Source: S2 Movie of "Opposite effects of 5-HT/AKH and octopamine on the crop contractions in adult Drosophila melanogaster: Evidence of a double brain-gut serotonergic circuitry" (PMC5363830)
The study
The authors open the abdomen of restrained adult flies to expose the crop, the sugar-storage organ of the foregut, and record its muscle activity electrically and by video while applying sugars or neuromodulators to the crop, or injecting serotonin into the brain.

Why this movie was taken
It shows the crop after the fluid bathing it was replaced with 1 mM serotonin (5-HT) in saline; a separate movie shows basal activity. The fly is probably a 3-7 day old Canton-S male (strain not stated for the movie). Single colour view through a stereomicroscope, head to the left, abdomen to the right. There is no fluorescent marker: the flies were fed 125 nL of sucrose solution coloured with red amaranth dye, so the red body in the abdomen is the filled crop. The eyes are also red. No clock or scale bar is visible; playback speed is not stated, and many frames are duplicates. Whether the clip includes any pre-treatment period is unsure.

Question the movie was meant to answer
How does the crop move with serotonin in the bath, how often and how strongly does it contract?

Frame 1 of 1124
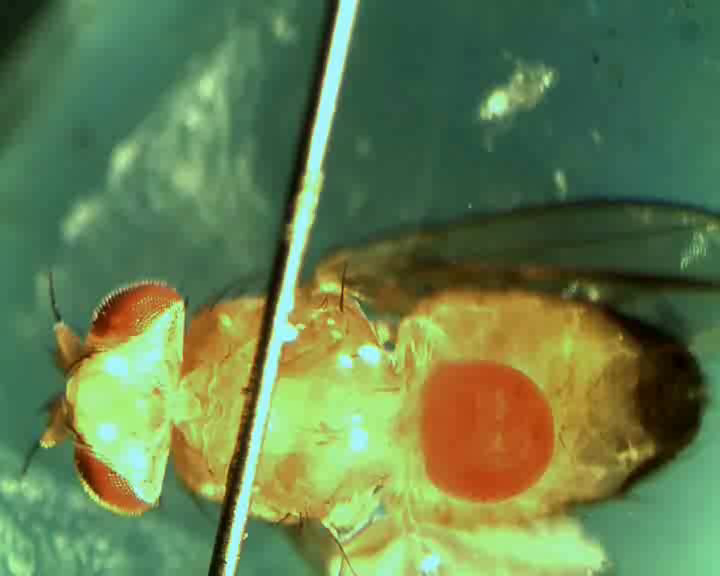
The crop is the fly's sugar reservoir, a blind sac that branches off the foregut and joins it through a narrow duct running forward through the thorax. A thin, cuticle-lined epithelium forms its wall, wrapped in a loose net of visceral muscle fibres. In flies generally, these muscles contract in waves that mix the stored meal and, together with valves along the duct, push it in small amounts toward the midgut, so crop activity helps set how fast sugar reaches the absorbing gut. Nerves and circulating amines tune the muscle. Serotonin in the bath should reach the fibres through the opened abdomen, so this test probes the crop at the periphery, although nerve endings on it could also respond.

Here the crop is well filled and distended: amaranth-dyed sucrose makes it a smooth, nearly round body in the front of the abdomen, slightly flattened on the side toward the thorax. No deep constriction cuts into its outline, so the wall is probably relaxed or between strong contractions, stretched by the meal. Dye is not obvious in the gut beyond, which suggests that most of the visible meal is still stored. One frame cannot give rate or strength, nor show whether serotonin is already acting.

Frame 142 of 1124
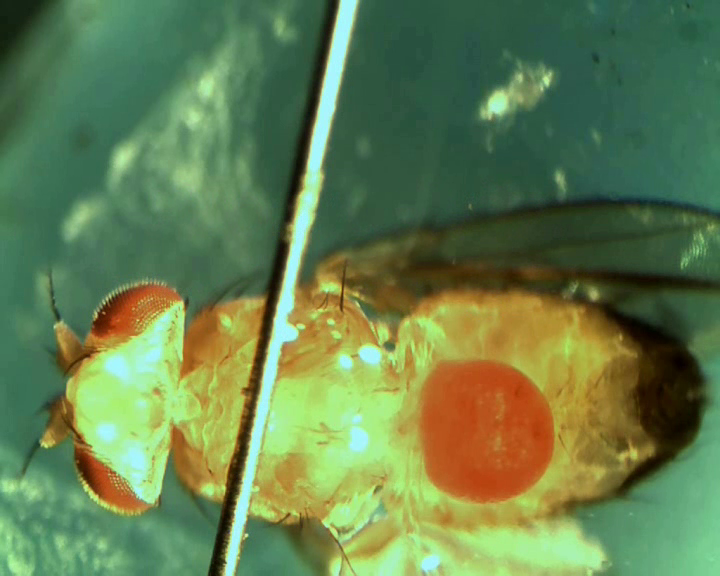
The crop keeps its full, rounded shape, with no constriction or travelling indentation in its wall and no visible loss of dyed sucrose. The on-screen title reads "basal, then 5-HT", so the clip starts before treatment. This settles what my first note left open: the crop is probably still in its basal state, and the quiet wall should not be read as an effect of serotonin.

A full crop can hold this shape if its muscle fibres carry only low tone against the pressure of the meal while the outlet valves stay closed; neither can be seen here. In flies generally, basal crop contractions are intermittent, so a quiet spell would be ordinary. The rest of the fly is just as motionless, however, and this stretch may be a held image behind the title, so the stillness cannot yet be counted as a basal contraction rate.

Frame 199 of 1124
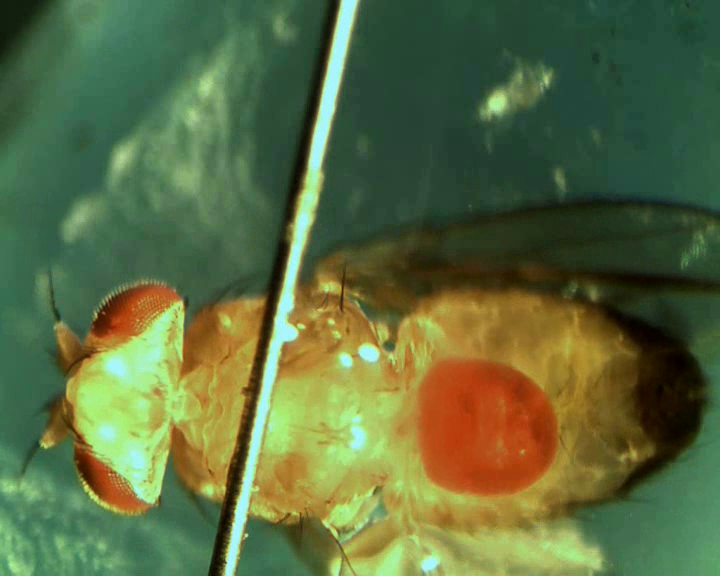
The crop is now moving on its own: its muscle net slowly squeezes the sac from side to side and the trapped meal bulges toward the rear. The crop narrows by roughly 5% across the abdomen and lengthens by a similar amount along the body axis, while thorax and abdominal wall stay in place. Its outlined area is nearly unchanged, so the fibres are probably redistributing sucrose inside a closed sac rather than emptying it, though a small outflow would not show.

The change builds gradually, with no deep ring of constriction. Uneven shortening of some fibres while others yield would explain it. Dark patches near the rear wall at the end may be local dimples, but the whole scene dims then, so lighting or a fade is also possible.

This movement makes a held image unlikely here. It is probably weak basal activity, since nothing yet marks the arrival of serotonin.

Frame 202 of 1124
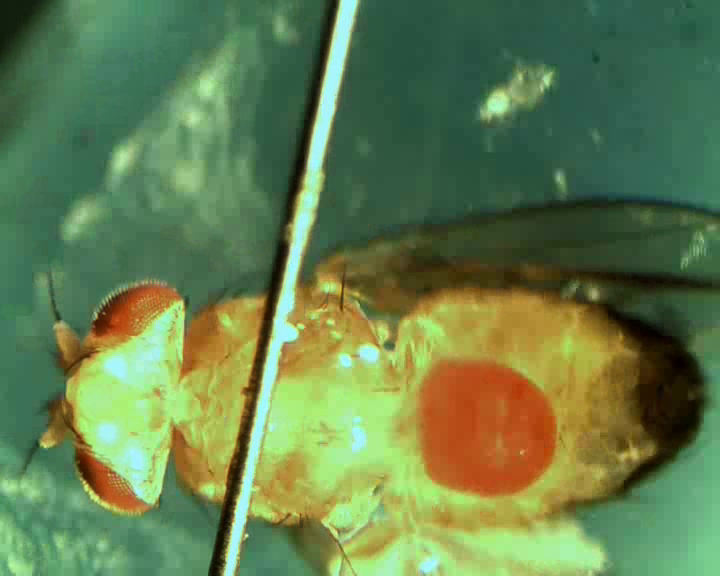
The crop did not contract measurably here: its outline holds to within about 1-2%, with no constriction and no loss of dyed sucrose, so the muscle net is holding the meal much as it did just before. The dark patches near its rear wall fade within a frame or two as the whole scene, including the bath and thorax, brightens abruptly. The bath and thorax return to the brightness they had before the dimming, so this was a passing change of light or exposure over the whole preparation. It weakens my suggestion that the patches might be local dimples. Fine folds could still have relaxed, but the softened image cannot show it.

The crop's shape and the loose tissue in the bath also match the view before the dimming, so a long stretch of activity was probably not skipped. No serotonin addition is visible, and I would still read this as basal activity: a full sac holding its meal at low tone after one slow, weak squeeze.

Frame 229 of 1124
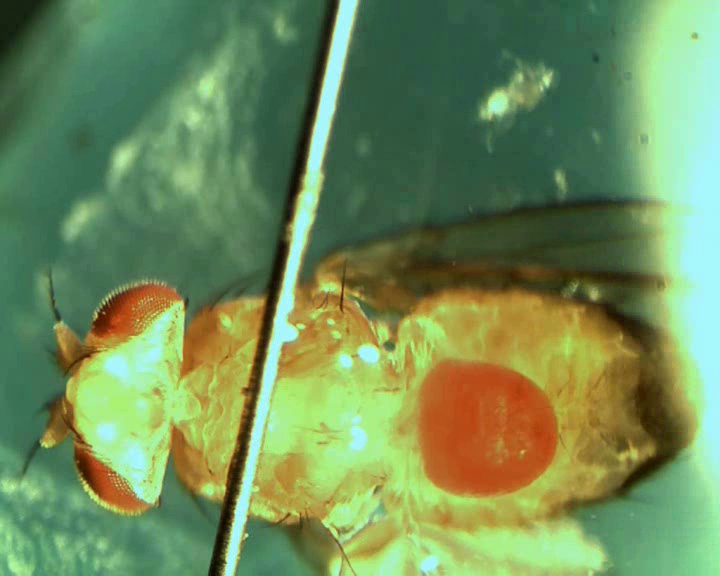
The crop is still holding its meal quietly: its muscle net keeps the sac at the same size and rounded shape, to within about 1-2%, with no constriction, travelling wave or loss of dyed sucrose. The fibres probably still carry low basal tone. The glints on the wall become more spread out at the end. Small ripples could do this, but new light on the wet surface could too, so I would not count a contraction.

A bright, out-of-focus object then enters quickly from behind the abdomen and covers its tip and the wing. It is probably a wick or pipette brought in to exchange the bath. If so, the crop muscle has not yet met serotonin. No fluid exchange is visible yet. Draining or adding fluid could also tug or stretch the crop, so its first movements afterwards need not be a serotonin response.

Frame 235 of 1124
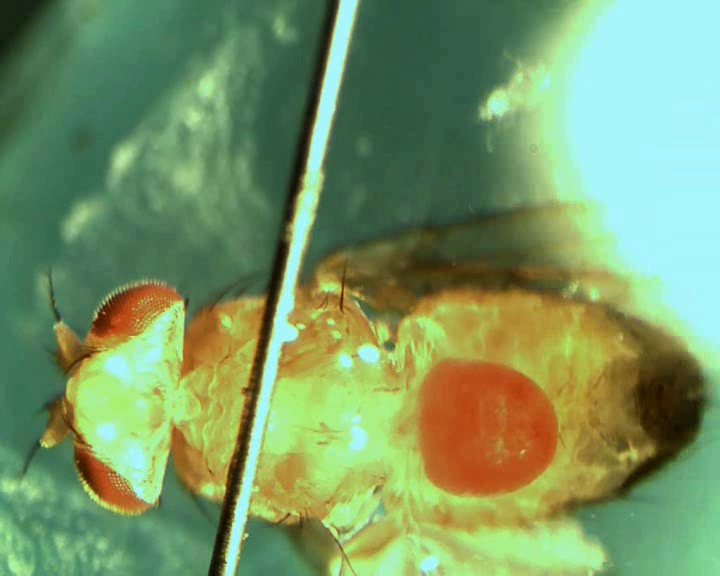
The crop stays quiet: its muscle net holds the sac at the same size and rounded shape, with no constriction, travelling indentation or visible loss of dyed sucrose. The fibres are probably still at low basal tone with the outlet closed. The interval is only a few frames, some of them duplicates, so it says little about contraction rate.

The bright object shifts quickly over the bath beside the wing and uncovers the abdomen tip, which is dark and blunt, as expected of a male. Its rounded, moving edge supports a wick or pipette over a simple lighting change. The loose tissue still visible in the bath does not drift, and neither crop nor abdominal wall is tugged, so there is no sign yet that fluid is being withdrawn or added. Serotonin has probably not reached the muscle, and this pose can serve as a pre-exchange reference for crop shape.

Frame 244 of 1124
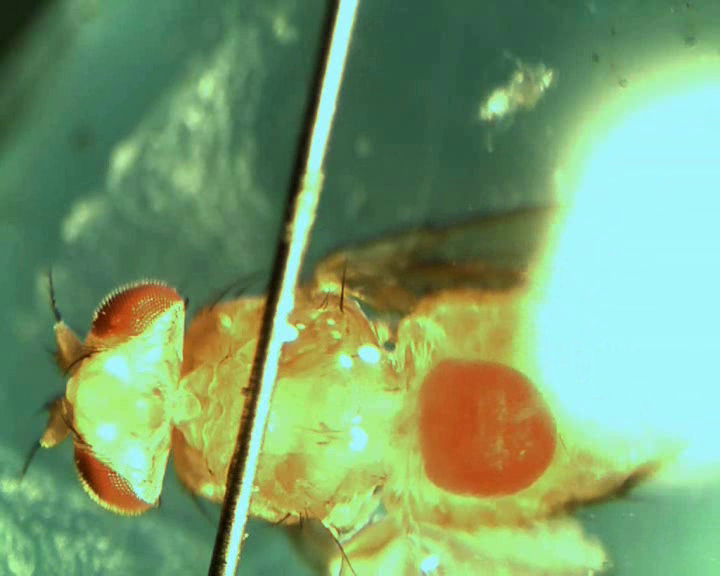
The crop muscle is still not contracting measurably: the sac keeps its size and rounded shape to within about 1-2%, with no constriction or visible loss of dyed sucrose. The fibres are probably still holding the meal at low tone. A faint pale streak appears on the rear wall only once the bright object sits beside it, so reflected light is more likely than a muscle fold.

The object, probably the wick or pipette, advances in steps over the abdomen tip until it nearly touches the crop's rear edge in view. Small round particles now appear and change position in the bath, the first hint of fluid moving around the fly, although the larger loose tissue stays put. This could be saline being withdrawn or serotonin arriving; the frames cannot separate them. If serotonin is arriving, the muscle shows no immediate response, but this interval is too short to judge its delay.

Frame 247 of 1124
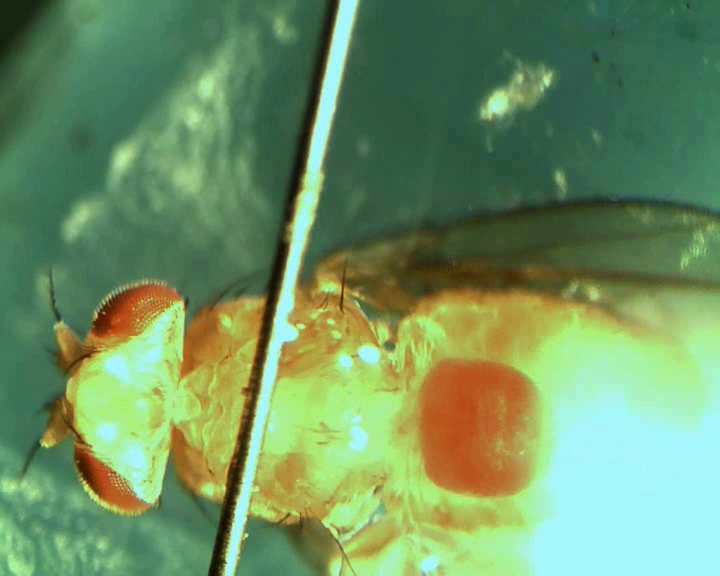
The crop muscle has probably not contracted here, although the sac looks shorter and squarer at the rear. The front wall and both sides stay where they were, and no dyed sucrose appears outside the crop. If the fibres had shortened a closed, full sac by this much, the displaced meal should have bulged its sides. The rear wall also seems to retreat just where the bright object, probably the wick or pipette, now lies, so glare hiding that edge is the simpler explanation. Brief pressure from the tool or fluid cannot be excluded.

The object has swept from the wing side to the rear and opposite flank of the abdomen. The uncovered wing and abdominal wall show no obvious displacement, and the larger loose tissue stays put while small particles shift. Fluid is therefore probably moving gently around the fly, but whether serotonin has reached the muscle remains unknown. This shape should not be counted as a response.

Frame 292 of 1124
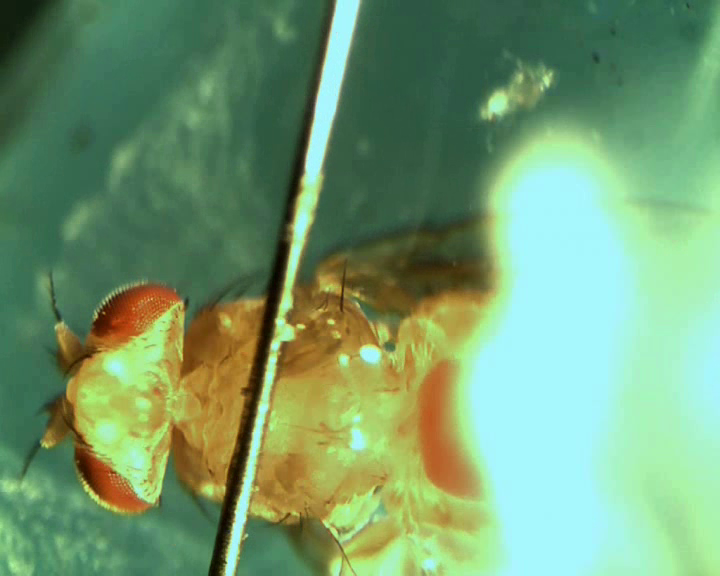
The crop muscle is still holding the full sac at steady low tone. When the bright tool briefly draws back, the rear wall reappears smooth and rounded, which confirms that glare, not shortening, produced the squarer shape in my last note. Through the next moments with the sac fully in view, its length and width hold to within about 1-2%, with no constriction, travelling wave or visible loss of dyed sucrose.

The tool, probably the wick or pipette, then returns and finally passes over the rear half of the crop. The exposed front wall stays in place, as do the thorax and the loose tissue in the bath, so the sac is not being visibly tugged; the dimmer thorax is probably just shadowed. Fluid is probably being exchanged close to the abdomen, but no flow shows whether serotonin has arrived. A contraction of the covered rear wall would now be missed, so this last stretch should not be scored.

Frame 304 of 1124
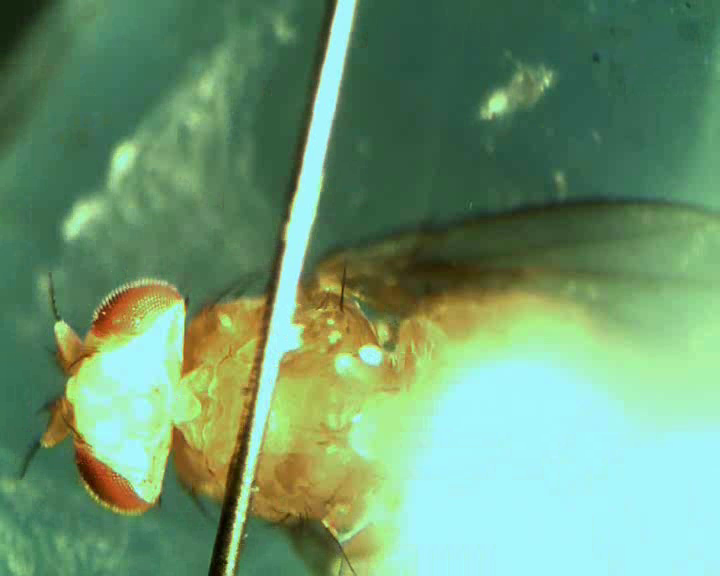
The crop's muscle activity cannot be judged in most of this interval, because the bright tool, probably the wick or pipette, covers the abdomen. When the tool last parts enough to show the front of the sac, the front wall keeps its position and smooth curve. The dyed sucrose there looks paler, but glare explains that better than emptying. The whole crop is then hidden, so any contraction would be missed.

The fly itself stays still: head, thorax and loose tissue hold their places, and the wing is undisturbed when uncovered. The sudden brightening of the head capsule, just after the thorax darkened, is probably light thrown by the tool, although a changing fluid film over the cuticle could add to it. Particles near the wing barely drift over the last few frames, so there is no clear sign of strong flow. The exchange is probably still under way, and serotonin's arrival at the crop muscle remains undated.

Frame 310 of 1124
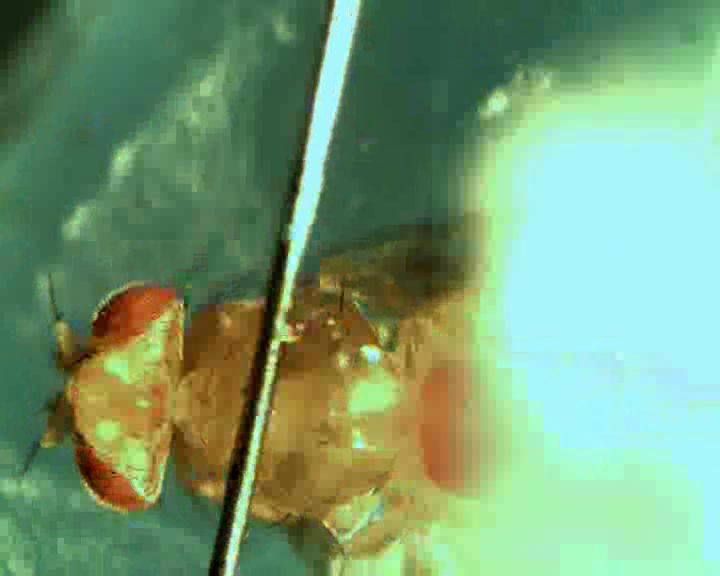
The crop still holds its dyed meal at the front. When the bright tool, probably the wick or pipette, jumps from over the abdomen to the wing side, the front wall reappears smooth and curved against the thorax, with no indentation. The sucrose behind it is strongly coloured again, so its paleness in my last note was glare rather than emptying. Only this front strip is exposed, however. The muscle over the middle and rear of the sac could be shortening unseen, so neither contraction rate nor total volume can be judged.

The head dims in the same step as the tool moves, which supports light thrown by the tool over a changing fluid film. Head, thorax and loose tissue keep their places, so the abrupt move does not visibly drag the fly. The exchange is probably continuing, but nothing shows whether serotonin has reached the muscle fibres, and the visible front wall gives no sign of a response.

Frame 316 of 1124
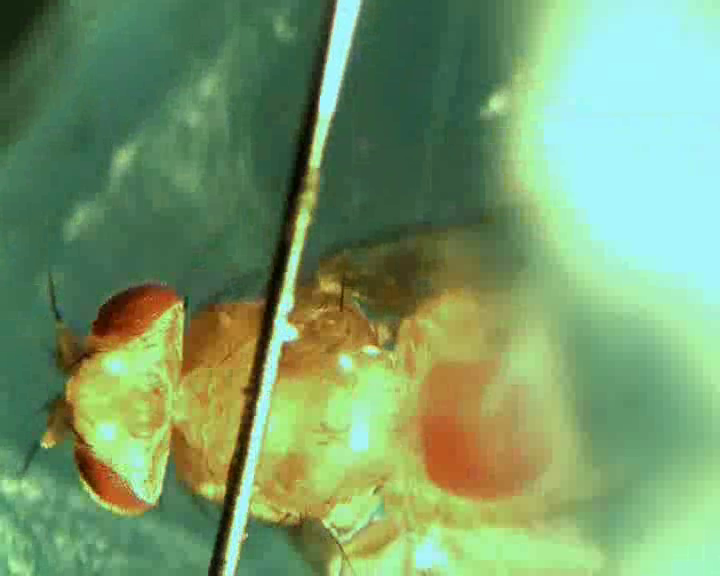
The crop reappears still full: the muscle net holds the dyed sucrose in a rounded sac, with the front wall and the flank away from the wing smooth and uncut. The middle and rear, hidden in my last note, have therefore not emptied noticeably or been left strongly constricted, although a brief contraction under cover could have been missed.

A pale wedge seems to notch the wing-side rear of the sac, but it runs on over the abdominal wall and faint dye shows through it. A reflection from the wet surface is more likely than a muscle indentation, so that edge should not be scored yet.

The bright tool, probably the wick or pipette, pulls back in one abrupt step, while head and thorax brighten and their highlights change shape. Altered light could do this, as could a changed fluid layer over the cuticle. Serotonin may have reached the muscle by now, but the exposed wall holds still over the last frames and gives no sign of a response.

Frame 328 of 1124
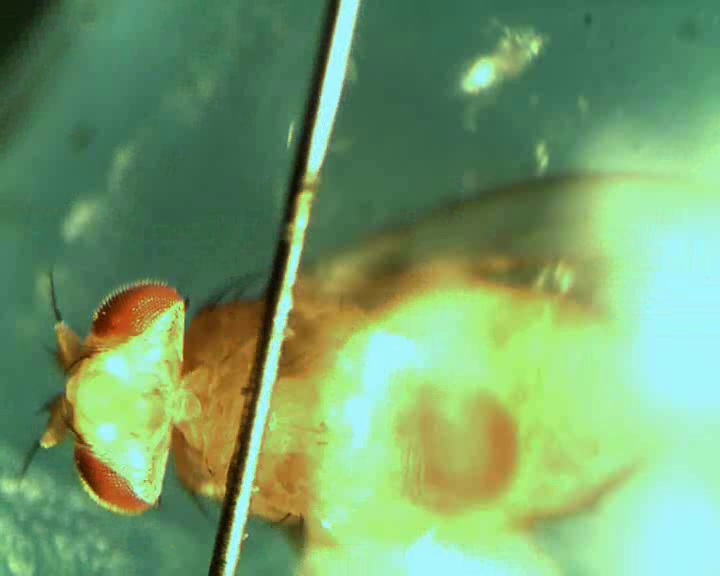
The fluid around the abdomen has now clearly been disturbed, probably as the serotonin solution arrives over the crop. The bright tool sweeps across the abdomen, and glare spreads over the rear thorax before the crop is mostly hidden. In the last step the wing lies farther out, loose tissue and particles in the bath have shifted, and a smooth, bright dome with a curved edge covers the rear thorax and abdomen. A drop or raised fluid layer would explain this better than the tool's light alone, though dye-free serotonin cannot be told from saline.

The crop still holds dyed sucrose, but appears about 10% smaller and displaced toward the thorax. I would not call this a contraction: a new curved fluid surface could bend its image, and inflow could push the sac. The pale centre, which leaves a U of dye, is probably reflection rather than local emptying. If serotonin has reached the muscle, its effect cannot be scored until the surface settles.

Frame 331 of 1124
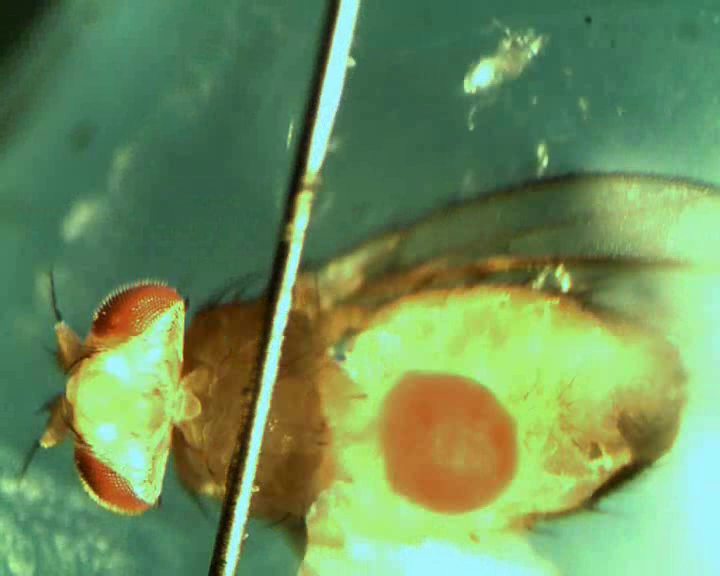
The crop comes through the fluid disturbance still full and rounded, so the muscle net has neither emptied it nor been left in a deep constriction. The bright dome clears in these few frames, and the wing, abdominal wall and tip sharpen, as expected if the tool withdraws and the fluid surface settles. The dyed sucrose now fills the centre of the sac, confirming that the U shape was reflection. Its rear wall and the flank away from the wing lie almost where they were, while the front and wing-side walls reappear. Glare therefore accounts for at least part of the smaller size I noted, and that should not be read as shortening.

The slightly flattened front and angular rear shoulder could reflect uneven muscle tone, but one clear view cannot show movement. Serotonin has probably been applied by now, though its arrival is not visible. This is a usable starting shape for scoring the response.

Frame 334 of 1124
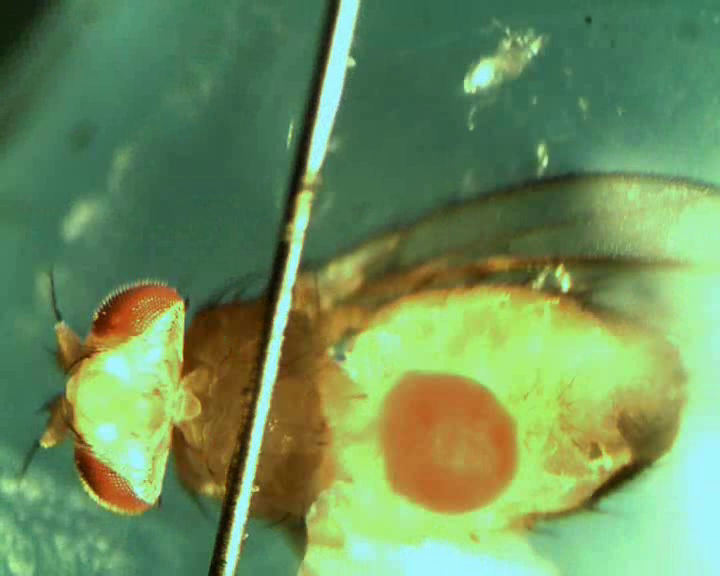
The crop did not visibly change: the muscle net holds the dyed sucrose in the same full sac, with no constriction, travelling wave or loss of meal. The slightly flattened front and angular rear shoulder are exactly as they were, so they give no evidence yet of fibres shortening or relaxing.

The wing, loose tissue and bath particles are equally fixed. That would fit a settled bath after the exchange, but so soon after the fluid was disturbed it more probably means these are near-duplicate frames, with little or no real time elapsed. This stillness therefore cannot be read as a lack of response to serotonin, nor as a delay before one. It only confirms the starting shape against which later movements can be scored.

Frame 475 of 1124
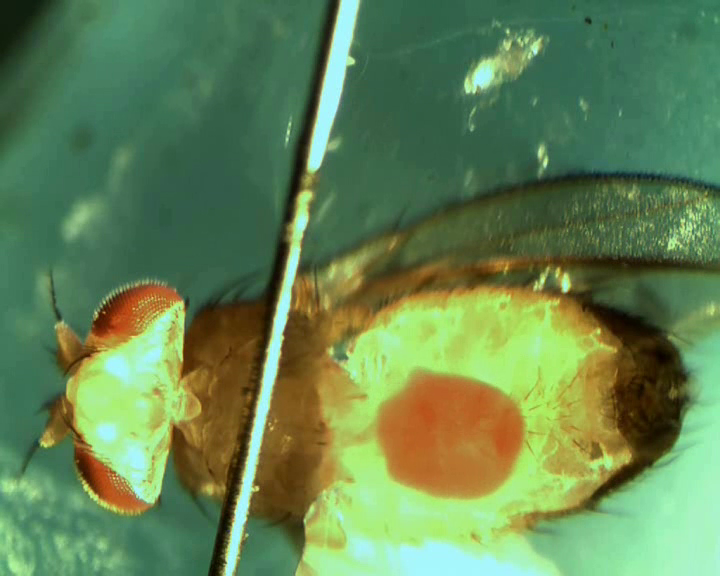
The crop muscle is now actively reshaping the sac, and serotonin is probably driving at least part of it. Squeezing begins almost as soon as the tool's glare leaves the abdomen tip: within about 40 frames the crop becomes roughly 15% narrower across the body and slightly longer, ending about 5% longer. It passes through a box-like shape with flattened sides, rounds up a little, and finally pulls into an angular corner at its wing-side front with a sloping rear flank. Thorax, wing and abdominal wall stay fixed, so fluid drag is unlikely.

These shifting corners support the uneven tone I suspected earlier: separate parts of the muscle net shorten while others yield. The narrowing is held, with only small, shallow ripples on it, so this looks more like raised tone than full contraction cycles. Outlined area falls by no more than about 5%, which clearing glare or a deeper sac could explain, and no dye appears beyond the crop.

The narrowing is about three times the roughly 5% seen before the exchange. In blowflies, serotonin on the crop increases muscle contractions (reviewed in PMC3969292), which fits, but mechanical stimulation by the exchange may contribute.

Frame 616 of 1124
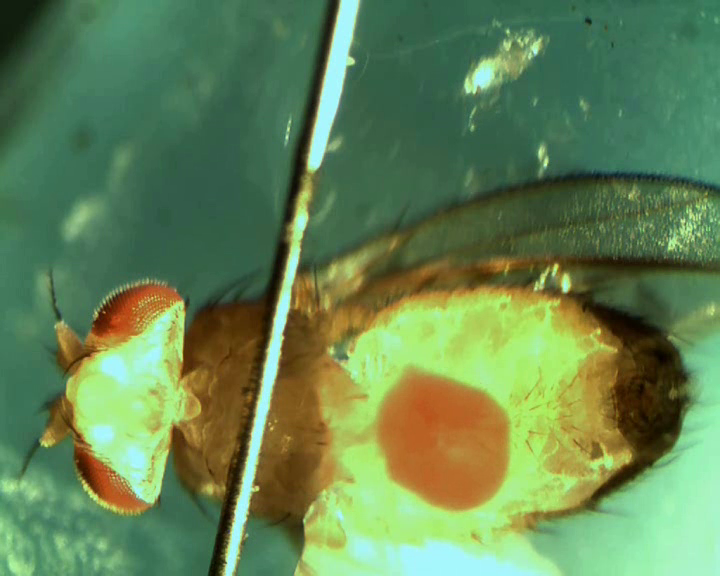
The crop muscle switches its main direction of shortening and begins deep, repeated local contractions. The sac holds its long, narrow shape at first, with the wing-side front corner drawn out and only shallow dents beside it. After about 45 frames that corner swells into a lobe, the rear wall pulls forward, and the crop becomes roughly 12% shorter along the body and about 20% wider at its broadest. Lengthwise fibres probably shorten as those around the sac yield, the reverse of the narrowing in my last note.

A notch now indents the front wall on the wing side at least three times, deepest the second time, when the wall beyond it bulges as a lobe. Between notches that flank flattens and the angular corner or a small knob returns, and the opposite flank bulges. The notch is one-sided, which supports local shortening within the muscle net rather than a complete ring. Outlined area changes by only a few per cent and no dye escapes, so net emptying is still not evident.

Thorax and wing stay fixed and the tool is absent, so continuing contact cannot explain this. Activity that strengthens well after the exchange fits serotonin better than a passing disturbance, as drug would need time to penetrate the muscle.

